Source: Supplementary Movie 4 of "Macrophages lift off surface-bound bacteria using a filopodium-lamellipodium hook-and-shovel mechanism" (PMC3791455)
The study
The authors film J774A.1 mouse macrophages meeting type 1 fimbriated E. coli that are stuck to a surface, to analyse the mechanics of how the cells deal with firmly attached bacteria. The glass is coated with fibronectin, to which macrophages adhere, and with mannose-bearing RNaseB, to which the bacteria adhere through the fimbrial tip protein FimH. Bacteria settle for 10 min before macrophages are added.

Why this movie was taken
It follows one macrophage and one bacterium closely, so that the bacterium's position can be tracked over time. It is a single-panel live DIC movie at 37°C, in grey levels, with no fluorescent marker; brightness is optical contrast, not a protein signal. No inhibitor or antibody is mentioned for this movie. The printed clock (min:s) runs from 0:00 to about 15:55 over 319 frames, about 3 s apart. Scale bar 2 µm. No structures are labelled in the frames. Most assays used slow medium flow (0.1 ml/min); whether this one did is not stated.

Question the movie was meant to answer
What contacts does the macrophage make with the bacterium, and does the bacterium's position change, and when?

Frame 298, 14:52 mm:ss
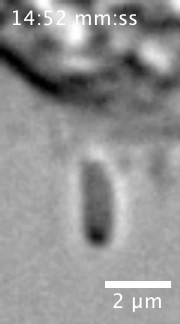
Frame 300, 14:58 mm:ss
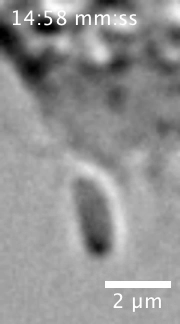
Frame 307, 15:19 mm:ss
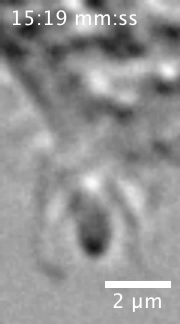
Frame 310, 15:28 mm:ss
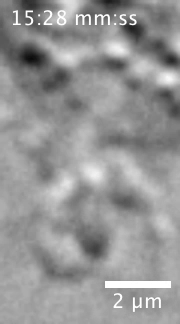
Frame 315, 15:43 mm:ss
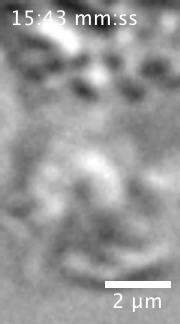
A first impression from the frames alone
First large displacement is a fast shift away from the macrophage that is not recovered before wrapping. Seen: in about 6 s (14:52-14:58) the far end, until then mostly a pivot, moves about 0.3 µm away from the cell. The near pole swings away from the advancing sheet, reversing the usual lean to about 10° the other way. By 15:19 the near pole is nearly upright again, but the far end has not gone back. Established: type 1 fimbriae can extend under load, and FimH-mannose bonds strengthen under tension. Inference: the lamella pushes before any net inward pull. The lack of recoil favours bond slip and re-formation, or a load that is still applied, over purely elastic stretch. Pushing could peel a multivalent anchorage from one end.

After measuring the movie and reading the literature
Macrophage nudges stuck bacterium outward before engulfing it
In the three close macrophage encounters measured, a bacterium stuck to the glass shifted about 0.2-0.3 µm away from the cell as its thin sheet arrived, and in one of them the shift partly reversed when the sheet drew back.

A rod-shaped E. coli, held to mannose-coated glass by its fimbriae, sits almost still for many minutes while a macrophage probes it. I asked whether its first large movement is a push away from the cell, and whether lack of recoil means that surface bonds slipped. Force, height and, in Movies 4 and 5, stage drift could not be tested directly.

The movement is real. Between 14:52 and 14:55 the far pole jumps 0.23 µm away from the macrophage, reaching 0.32 µm three seconds later; the largest earlier step is 0.10 µm. The near pole moves about 0.5 µm and the rod turns from 4° to 13° as the sheet reaches it. The lean had changed sign minutes earlier, and a slow outward creep of 0.28 µm, perhaps partly lengthening, came first. After about 15:07 membrane hides the near half.

The direction repeats, in small numbers: 3 of 3 trackable encounters, each a single bacterium. Movie 5 moves out 0.20 µm; Movie 1 about 0.2 µm relative to a neighbour, though only about 0.1 µm at times against a poorer reference. With a filopodium alone, Movie 6, no step exceeds 0.04 µm. Evidence also runs the other way: in Movie 4 the sheet reached or closely approached this pole at 9:21-9:30 and 11:04-12:16 without any step. Contact alone is therefore not enough.

On mechanism, Movie 4 never releases the membrane, so missing recoil cannot separate slipped bonds from a springy anchorage still under load. In Movie 5, when membrane withdrew, the bacterium came back, almost fully by one measure (+0.20 to +0.03 µm) and halfway by another (+0.21 to +0.10 µm). Movie 1 did not return. I favour an outward push on a partly elastic anchorage (push about 65%), with some bond slip allowed. Push is inferred from timing and direction.

The paper already plots this event. Figure 2a shows the creep, jump and plateau, then a dip before uptake, as unsigned distance; the text says only that displacement follows lamellipodium contact. The authors propose a lamellipodium pushed underneath that breaks bonds in sequence, without stating that the bacterium first moves outward. Neutrophils are known to push zymosan about 1 µm outward before taking it in. What remains new is modest: the sign of a published displacement, and one partial return.

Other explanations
1. Bond slip and re-formation (the first reader's preference), about 20%, alone or mixed with elastic shift. For: no recoil in Movie 4; no return in Movie 1; return in Movie 5 incomplete by template (+0.10 µm). Against: no unloaded interval in Movie 4, so missing recoil does not discriminate; Movie 5 did come back at least halfway.
2. Tilt, lifting or focus change as sole cause, about 10%. For: visible length 2.54 to 2.39 µm by frame 300. Against: dark far pole translated at 0.99 match. Lifting may accompany a push.
3. Stage movement, about 5% as sole cause. For: common sway of about ±0.1 µm in Movie 4; Movie 3 isolated bacteria have 99th-percentile steps of 0.09 and maxima of 0.18-0.21 µm; background pattern in Movie 4 does not follow the sway in the well-matched strips, so it is no glass mark. Against: step 0.23 µm, with unequal pole motion and rotation.

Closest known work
PMC3791455 (opened): same bacterium, same displacement magnitude. Left over: sign, two-pole motion, the partial return in Movie 5.
PMC3029235 (opened), nearest independent result: neutrophils push zymosan outward 1.03±0.3 µm before internalising it, versus 0.12±0.14 µm for antibody-coated targets. Same: outward push before engulfment. Differs: neutrophils, no bacterium tethered to a surface.
PMC8585483, PMC6946705 (openings only): forces during engulfment. PMC3716708 (opening only): phagocytosis of surface-adhering staphylococci.

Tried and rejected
Background registration as drift reference: not usable. First Movie 5 template overlapped the scale bar (0.34-0.41 µm jumps); replaced by edge and by a template left of the bar, the latter limited by its search range at 0.28 µm. Movie 5 edge values after about frame 50 unreliable. First Movie 1 track used a wrong scale (62.8 instead of 11 px/µm), redone. A fourth bacterium (Movie 1, below) reached 0.25 µm downward at frame 28, then -0.13 µm at frame 34, match falling to 0.73-0.88: not counted. Movie 1's second reference is near the border and jumps 0.26 µm at frame 33: poor. Movie 4 tracking fails after about frame 309. Pure pivot before the step rejected.

